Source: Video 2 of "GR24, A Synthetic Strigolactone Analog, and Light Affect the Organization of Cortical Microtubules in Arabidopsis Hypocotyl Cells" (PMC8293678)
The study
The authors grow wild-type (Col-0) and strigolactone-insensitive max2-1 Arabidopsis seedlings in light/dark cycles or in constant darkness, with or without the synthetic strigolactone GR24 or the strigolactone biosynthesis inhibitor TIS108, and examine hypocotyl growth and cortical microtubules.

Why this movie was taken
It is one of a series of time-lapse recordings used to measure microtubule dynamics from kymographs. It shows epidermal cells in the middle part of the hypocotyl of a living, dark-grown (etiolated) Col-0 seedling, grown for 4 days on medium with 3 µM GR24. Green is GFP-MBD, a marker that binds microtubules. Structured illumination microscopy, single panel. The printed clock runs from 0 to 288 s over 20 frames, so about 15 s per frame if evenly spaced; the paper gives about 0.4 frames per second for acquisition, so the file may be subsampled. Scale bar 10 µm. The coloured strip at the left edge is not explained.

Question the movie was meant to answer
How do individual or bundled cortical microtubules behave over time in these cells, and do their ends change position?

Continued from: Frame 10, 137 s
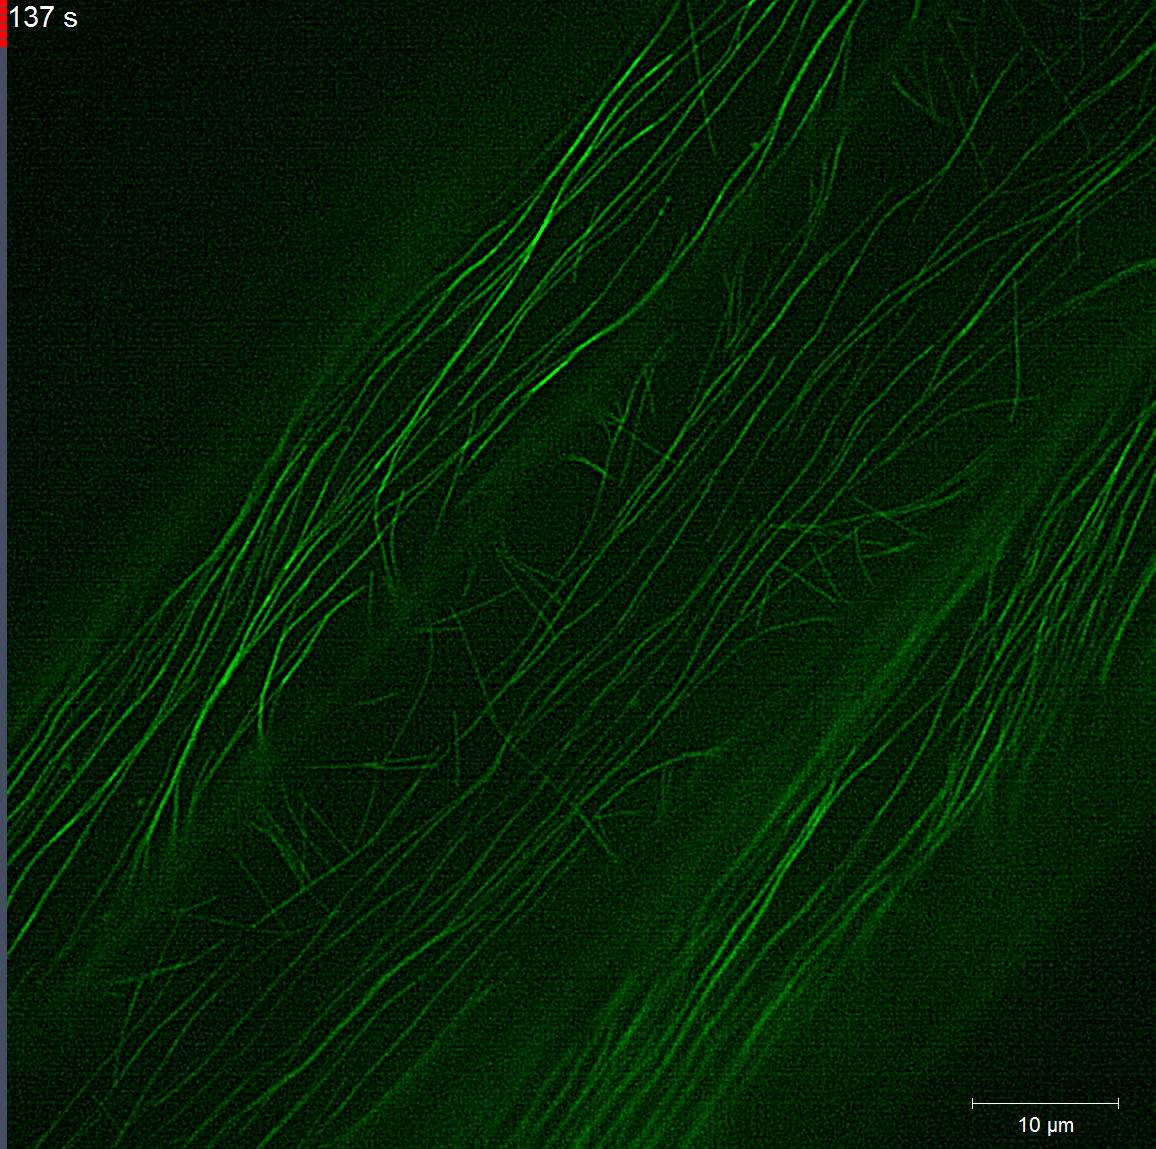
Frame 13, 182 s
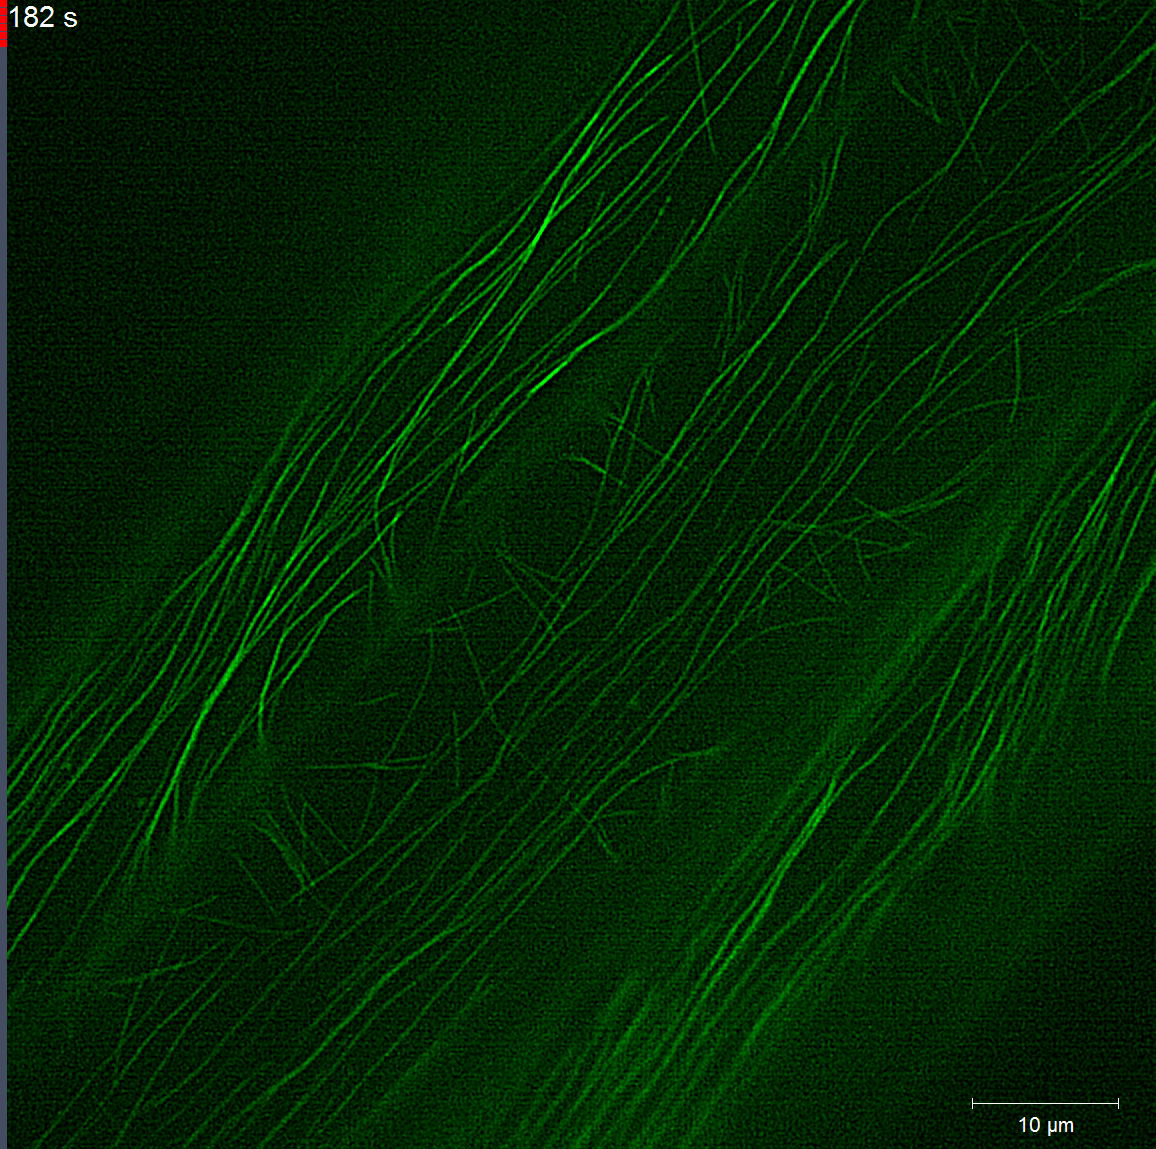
The cells continue to turn over individual microtubule ends inside arrays that hold their course. In the first flanking cell, a strand deep in the array lengthens by roughly 2 µm and now reaches the curved microtubules near the inner margin. Two outer ends that had lost their tips creep forward again by 1.0 to 1.5 µm in small regular steps, which fits rescue and regrowth. By contrast, a strand farther along the same cell loses more than 5 µm between 137 and 152 s. The short bundle's free end shows little net change, but not because it paused: it grows to touch a microtubule lying across its path by 167 s, and by 182 s its brighter filaments have fallen back.

In the middle cell, one oblique microtubule near the side margin loses nearly 3 µm from its tip within the first 30 s, after which the tip holds. The bright oblique one that had shortened appears to regain about 1 µm.

The other flanking cell also turns over polymer: one strand loses about 6 µm by 167 s while its neighbours persist, so focus alone is an unlikely cause.

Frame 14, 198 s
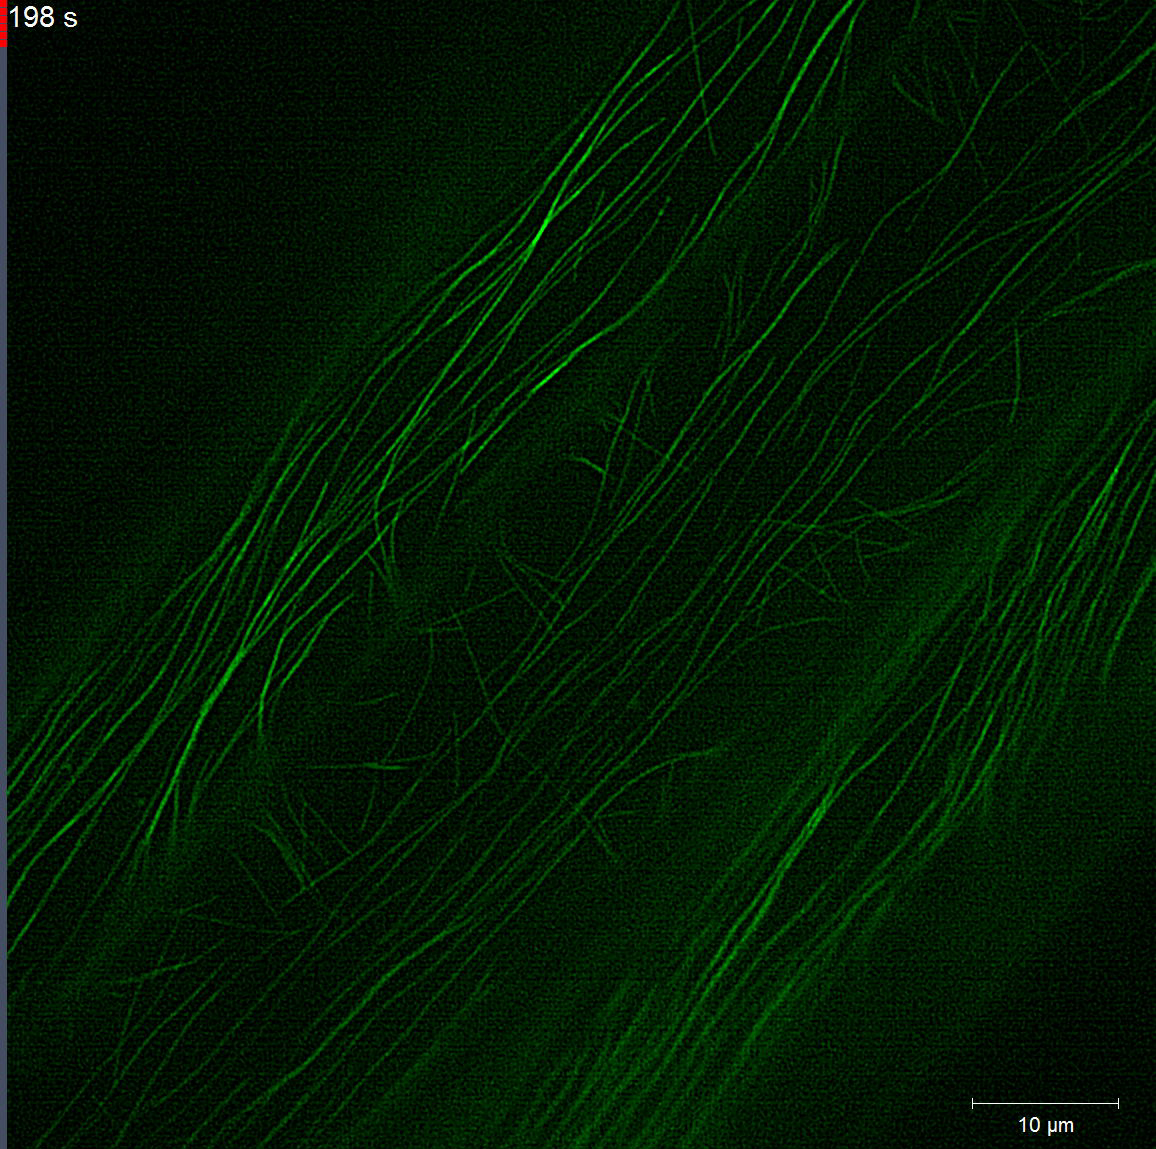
The cells keep their arrays in place over these 16 s while polymer is lost quickly from a few microtubules. In the first flanking cell, the short bundle's free end pulls back by about 1 µm from the microtubule it had touched, widening the gap between them, while its margin-side end stays put. This is its second retreat from that obstacle, which fits catastrophe after an encounter; severing, or one filament sliding back along a partner, would look similar. Farther along the same cell, a thin microtubule disappears over 4 to 5 µm, faster than any growth seen so far and best explained by complete plus-end depolymerisation.

A neighbouring strand, which reached the curved microtubules at 182 s, has a fainter tip there now; it may have lost a filament, but a slight focus change could also explain this. The outer ends of the same array continue their slow advance, so loss is not coordinated across the cell. Most short oblique microtubules in the middle cell also persist, which supports local turnover on a stable framework.

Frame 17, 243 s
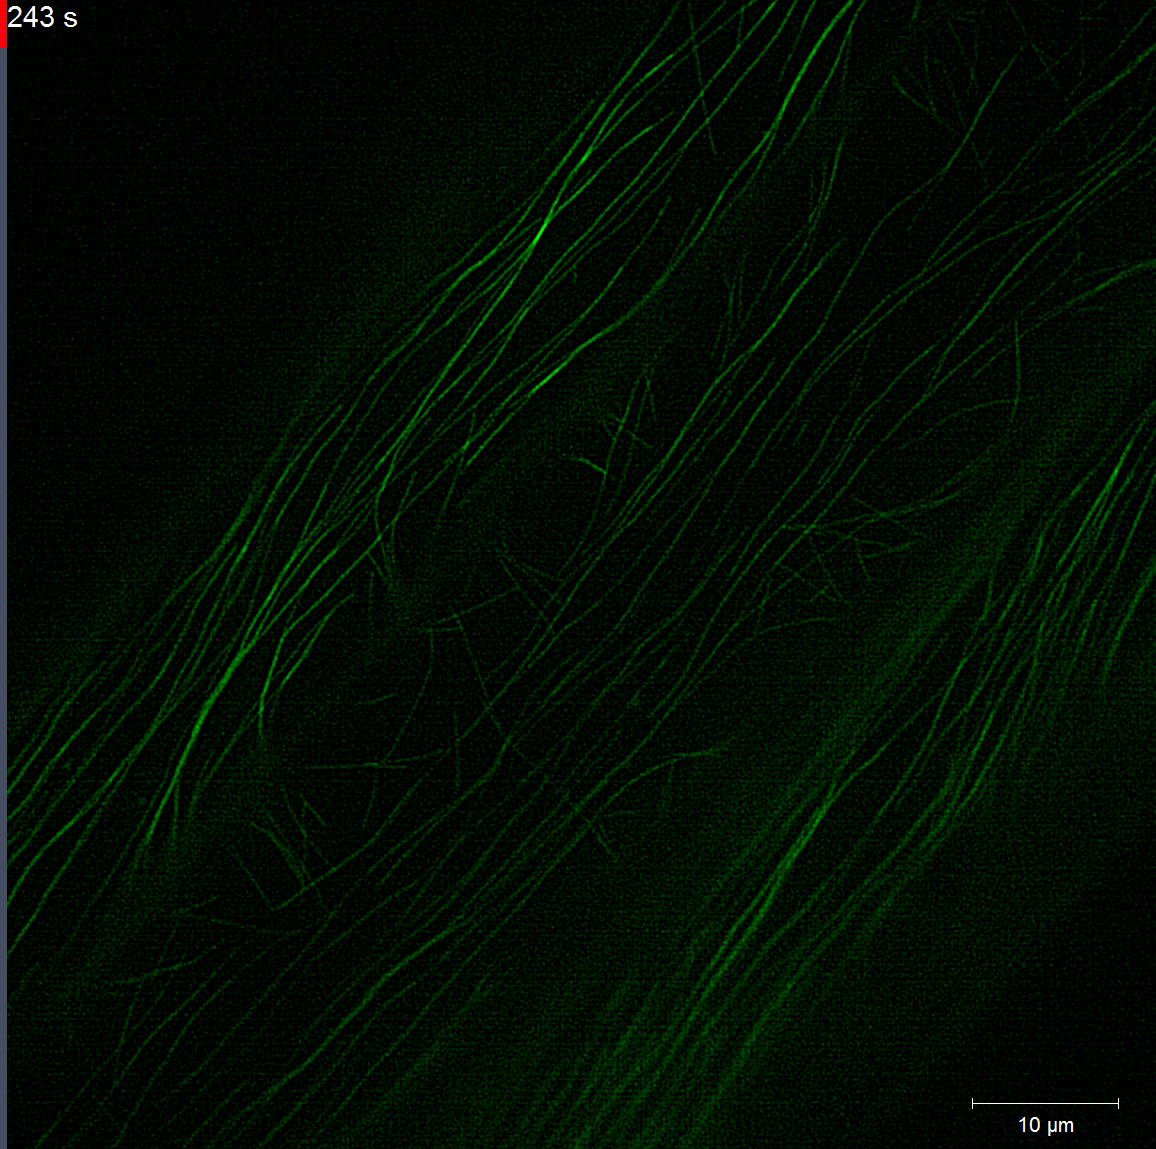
The cells keep turning over microtubule ends within arrays that otherwise hold their course. In the first flanking cell, the thin microtubule that had stopped at the curved ones near the inner margin by about 121 s stays there until 198 s, then loses 4 to 5 µm within 15 s. A long pause at an obstacle followed by rapid depolymerisation matches encounter-based catastrophe in other Arabidopsis cells (PMC4715342), though severing is possible. Close to where it ended, another microtubule grows by about 1.5 to 2 µm, and two exposed ends toward the outer side extend by 1.0 to 1.5 µm in a steady advance that began well before this interval. The short bundle's free end shows almost no net displacement.

In the middle cell, a long microtubule shrinks by about 6 µm over these 45 s, in successive steps of 1 to 3 µm. One entering the cluster near the far side margin loses 2 to 3 µm, and most of the cluster persists. Both retreats begin before the overall signal drops at 243 s, so depolymerisation explains them better than dimming does.

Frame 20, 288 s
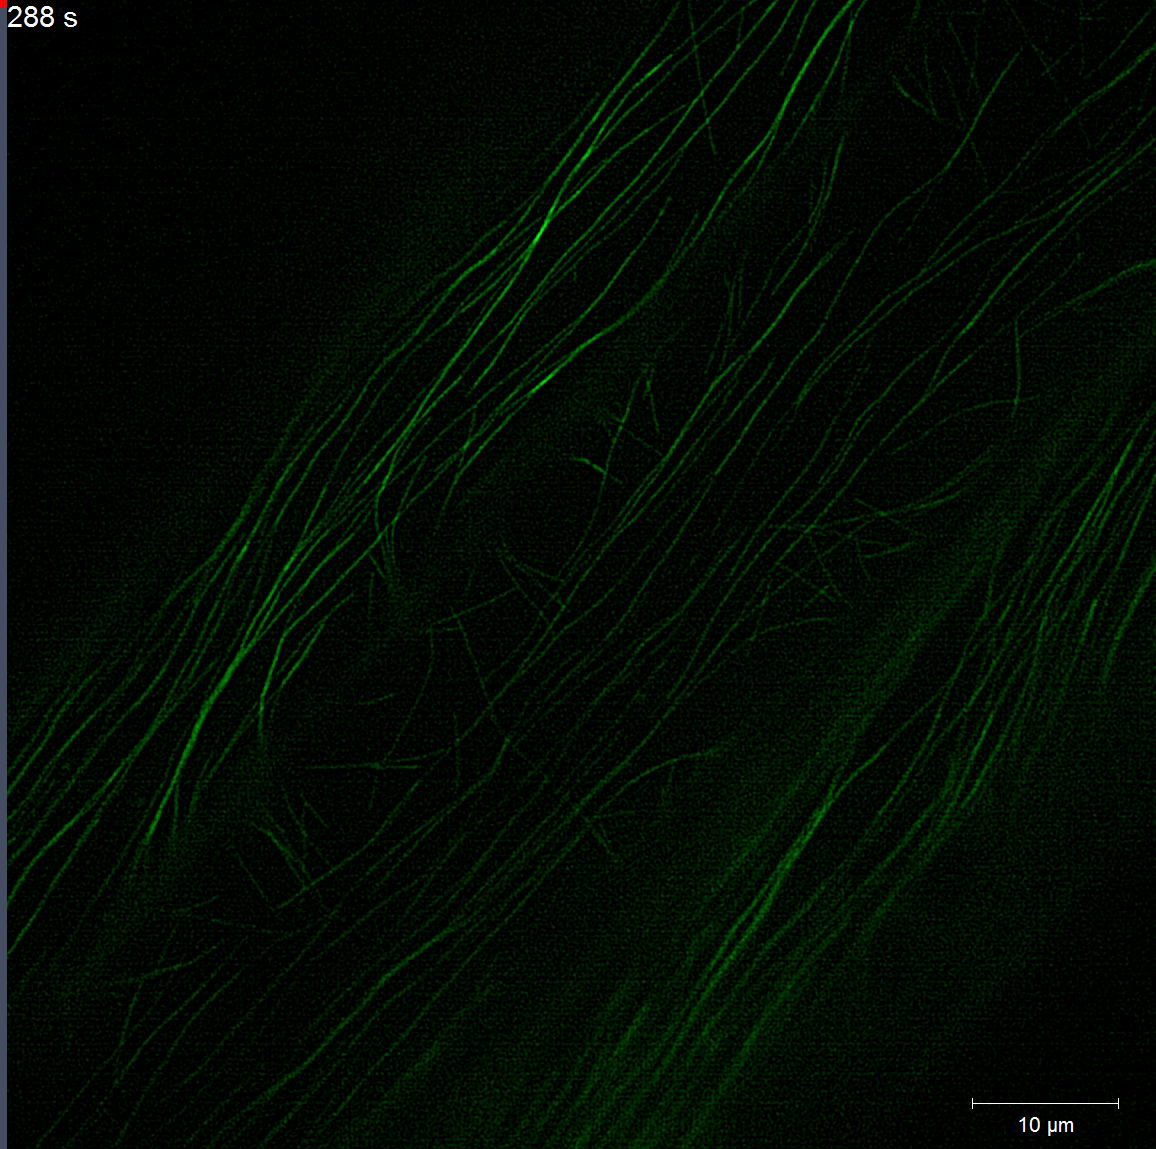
The cells reach the end of the recording with their arrays in place, while individual microtubules still grow or collapse. In the other flanking cell, a thin microtubule loses about 7 µm between 243 and 258 s, and its remainder is gone by 273 s. Its neighbours persist and the overall signal is stronger at 273 s, so rapid depolymerisation explains this better than simple dimming. A separate strand in that cell gains a short, brighter segment that persists; a second filament may have joined it, although a local focus shift could look the same.

In the middle cell, the long microtubule that had been retreating loses its remaining visible stretch by 273 s. In the first flanking cell, several ends keep advancing by about 1 to 1.5 µm, while the short bundle's free end stays paused.

Over nearly five minutes, then, ends grew slowly, shrank fast or paused without reorienting the longitudinal array. Without an untreated control, this movie cannot show whether GR24 contributes to that stability.

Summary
These hypocotyl epidermal cells keep a longitudinal array under the plasma membrane while many microtubule ends grow slowly and shrink fast along its tracks. In the first flanking cell, several ends advance steadily at about 1.5 to 2.5 µm per minute for one to three minutes; one thin microtubule in the other flanking cell grows at about 5 µm per minute until 121 s. Losses are abrupt, often 3 to 7 µm within 15 s, as in a deep end of the first flanking cell (106 to 121 s), a thin microtubule there (198 to 213 s) and one in the other flanking cell (243 to 258 s). Some ends then regrow. This asymmetry suits plus-end growth, catastrophe and rescue, though sliding or severing may explain single cases.

Bundle courses, branch points and most short oblique microtubules persisted from 0 to 288 s; about nine tenths of the initial tracks were still occupied at the end, and the mean orientation changed by about 2° or less. Such local turnover probably lets an array renew itself without losing the orientation that guides cellulose deposition. The overall dimming is probably bleaching or focus.

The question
Answered descriptively for these cells. Bundles hold their course, but single filaments and bundle members clearly change position at their ends in all three cells. The strongest cases are the outer strand of the first flanking cell, which lost several micrometres between 76 and 121 s and then regrew by more than 3 µm, and the 4 to 5 µm loss after a long pause (198 to 213 s). Ends behave independently, and the array did not reorient by 288 s.

Frames about 15 s apart make the shrinkage rates lower limits, and GFP-MBD shows neither polarity nor filament number, so plus-end behaviour is inferred. With no untreated, light-grown or max2-1 cells here, no effect of GR24 can be judged.

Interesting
Some ends stall or retreat where they meet other microtubules. The short bundle's tip nearly reached a crossing microtubule at 60 s and touched it by 167 s, and fell back each time; another end stopped at the curved microtubules by about 121 s, stayed until 198 s, then collapsed. In other Arabidopsis cells, encounters often bring a pause and then catastrophe (PMC4715342). This is plausible but rests on few cases; faster imaging with an EB1 marker would test it.

Short, oblique or nearly transverse microtubules cluster near the middle cell's side margins and mostly persist for 288 s, although a few lose 2 to 3 µm. They may be anchored or stabilised near cell edges. Persistence is fairly certain, the cause is not; photobleaching recovery and a tubulin marker would test turnover and any GFP-MBD effect.

Several flanking-cell bundles bend together and end at the inner margin. They may continue onto the side wall below the focal plane, so the short bundle's "fixed" margin-side end might not be a true end. This is plausible but unproven; z-stacks would show whether they continue.

